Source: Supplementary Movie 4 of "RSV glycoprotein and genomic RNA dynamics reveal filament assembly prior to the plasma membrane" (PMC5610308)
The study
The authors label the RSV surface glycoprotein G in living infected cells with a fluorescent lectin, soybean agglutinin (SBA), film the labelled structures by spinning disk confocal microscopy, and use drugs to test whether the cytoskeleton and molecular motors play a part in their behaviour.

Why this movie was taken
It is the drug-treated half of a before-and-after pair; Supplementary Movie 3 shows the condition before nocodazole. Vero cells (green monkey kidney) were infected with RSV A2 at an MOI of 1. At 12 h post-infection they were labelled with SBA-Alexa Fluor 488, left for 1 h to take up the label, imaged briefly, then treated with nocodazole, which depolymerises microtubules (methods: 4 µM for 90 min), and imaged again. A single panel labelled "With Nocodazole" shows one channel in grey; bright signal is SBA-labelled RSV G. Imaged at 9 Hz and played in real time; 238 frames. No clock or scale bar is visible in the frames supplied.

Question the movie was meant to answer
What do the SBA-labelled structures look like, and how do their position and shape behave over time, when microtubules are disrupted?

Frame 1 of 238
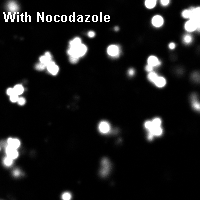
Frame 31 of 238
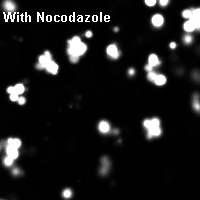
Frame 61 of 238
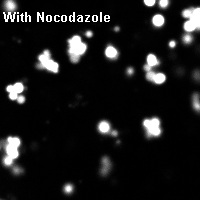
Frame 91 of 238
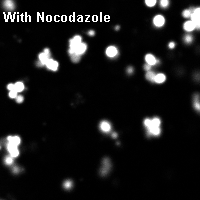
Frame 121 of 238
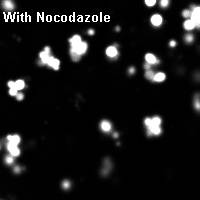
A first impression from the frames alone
The four-body cluster makes one persistent, accelerating then slowing creep, and displacement falls steadily along the arc of neighbours. Seen: the cluster hardly moves for about 3-4 s, then travels one way until about frame 183, fastest around frames 95-183, and then slows. Its net path is about one width of its largest member. By eye, the next cluster moves roughly half to two thirds as far, the third about a third as far, and the large single beyond them slightly the opposite way. Inference: this is a local flow or deformation field, not whole-field stage drift and not pure diffusion. Persistent motion without microtubules points to actomyosin flow, retraction of a cell edge, or motion of a neighbouring cell. A few surviving nocodazole-resistant microtubules are less likely, because the speed is very low. The notes added up the creep but did not describe its time course or its gradient.

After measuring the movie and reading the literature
One vesicle cluster creeps after microtubule drug
After a drug that dismantles the cell's microtubule tracks, 1 of 14 tracked groups of virus-protein vesicles clearly crept one way for 26 seconds, while the claimed orderly flow across its neighbours could not be told from chance once that one cluster was left out, and the cause is untested.

RSV G vesicles normally shoot out filaments along microtubules. Nocodazole stops that, and the paper reads what remains as diffusion. The first reader saw one four-vesicle cluster creep, with neighbours creeping progressively less, and inferred a local flow.

The decisive tests of cause (fiducial beads, an actin or membrane marker, blebbistatin added to nocodazole) cannot be run on this one-channel movie. The tests of a flow that could be run did not support it. Of 14 tracked bodies, 1 exceeds shared drift plus random steps after correction: the four-body cluster, at 1- and 2-s steps (family-wise p 0.0015 and 0.004), though not at 3 s (0.11). The left-right gradient is p=0.04 with this cluster and 0.12 without it, and nearest neighbours do not agree (p=0.16).

The creep of that cluster is real. Three trackers put its upward travel at 12-14 px in 26 s, a little more than its largest vesicle's width. It advances in 24 of 26 one-second steps, with MSD exponent 1.81. Speed rises from 0.28 to 0.67-0.77 px/s near frames 91-181, then falls to about 0.4; the rise survives correction for window choice (p=0.003) and appears in 4 of 4 members. There is no early pause.

The four named bodies do fall in order, -12.2, -7.5, -4.6 and +1.6 px. But 13 of 14 bodies share an upward displacement, median 3.7 px. A small vesicle inside the arc breaks the order at -7.0 px, the cluster below moves less, a lone body moves 14.5 px with near-diffusive statistics, and nearby specks go left. Clusters 1 and 2 peak at different times, with velocity correlation 0.04.

Residual actomyosin or cytoplasmic movement acting on that cluster is my best guess (about 40%), but untested; a surviving microtubule, whole-cell movement and chance remain open.

The paper says motion was halted. Its Fig. 7a post-nocodazole map is this very field: the creeping cluster is an elongated patch without comment, and the arrowhead marks the non-creeping single vesicle. That is an overstatement for one body; the finding that rapid filament extension needs microtubules is untouched. Fig. 9b and the supplements add nothing on the creep. Directed motion without microtubules is already known, most closely in nocodazole-treated amoebae and in colchicine-treated fibroblasts. What is left as new is one example.

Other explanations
1. Independent diffusion plus shared drift with a chance ordering: ~20% for everything including the cluster (FWER 0.0015-0.11); but it is adequate for the other 13 bodies, none of which is significant. Four ranked bodies fall in order by chance 1 time in 24, and they were picked after looking.
2. Motion or retraction of the whole cell or a neighbour, ~15%: would give a broad gradient; the gradient is p=0.04 with and 0.12 without the cluster; no outline to test it.
3. Surviving microtubules or a motor pulling this cluster alone, ~20%: fits a single directed body with its own time course better than a field does; against it, low speed without runs and stops. The paper says drug effects were verified by immunofluorescence, not in this cell.
4. Uniform stage or focus drift alone, ~3%: explains up to 3-4 px shared by 13 of 14 bodies, not 12 vs 4.6 px or the single going down.
5. Bleaching or saturation bias, ~2%: three trackers agree.
6. Optical distortion: would not move bodies in a fixed field; negligible.

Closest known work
Nearest: PMC5155589 (opened): Acanthamoeba particles stay superdiffusive (exponent ~1.6-1.7) in nocodazole, partly from remaining slow cell drift, and depend on myosin II. Same kind of motion; different cell and cargo. Left as new: only one example with RSV G vesicles in a Vero cell.
PMC5610308 (source, opened): same field, called halted/diffusive; no creep measured.
PMC9262236 (opened): RSV ribonucleoproteins; nocodazole abolishes almost all fast directed motion, displacement and speed fall. Same virus and drug, different label; no persistent creep in the passages read.
PMC6125338 (opened): fibroblast vesicles keep directed motion in colchicine and lose it in blebbistatin. Same principle; runs mostly under 0.5 s and faster.
PMC2705188 (opened): nocodazole induces RhoA-dependent contractions, mostly in non-adherent cells.
PMC2777510 (opened): viruses drift with retrograde actin flow, example 0.08 um/s; surface-bound particles.
PMC4071412 (opened): review of actin and microtubule endosome motility.

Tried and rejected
Steady arc gradient: rejected when the small body between cluster 3 and the single was tracked without the caption. Field-wide gradient: not significant without the four-body cluster (p=0.12) or without it and the lone body (p=0.19). Shared local motion: nearest-neighbour agreement p=0.16. Initial 3-4 s pause: not found. Cluster rotation as proof of shear: clusters turn in different senses (about -20, 0, +8 degrees). Significant speed-up in other clusters: none (window-corrected p 0.11, 0.89, 0.20). Bleaching or clipping bias: rejected. Shared jitter: 1-s step correlations with the cluster only -0.18 to 0.27. Tracks of the top-right body (188,38) and two top-left specks jumped between objects and were discarded.

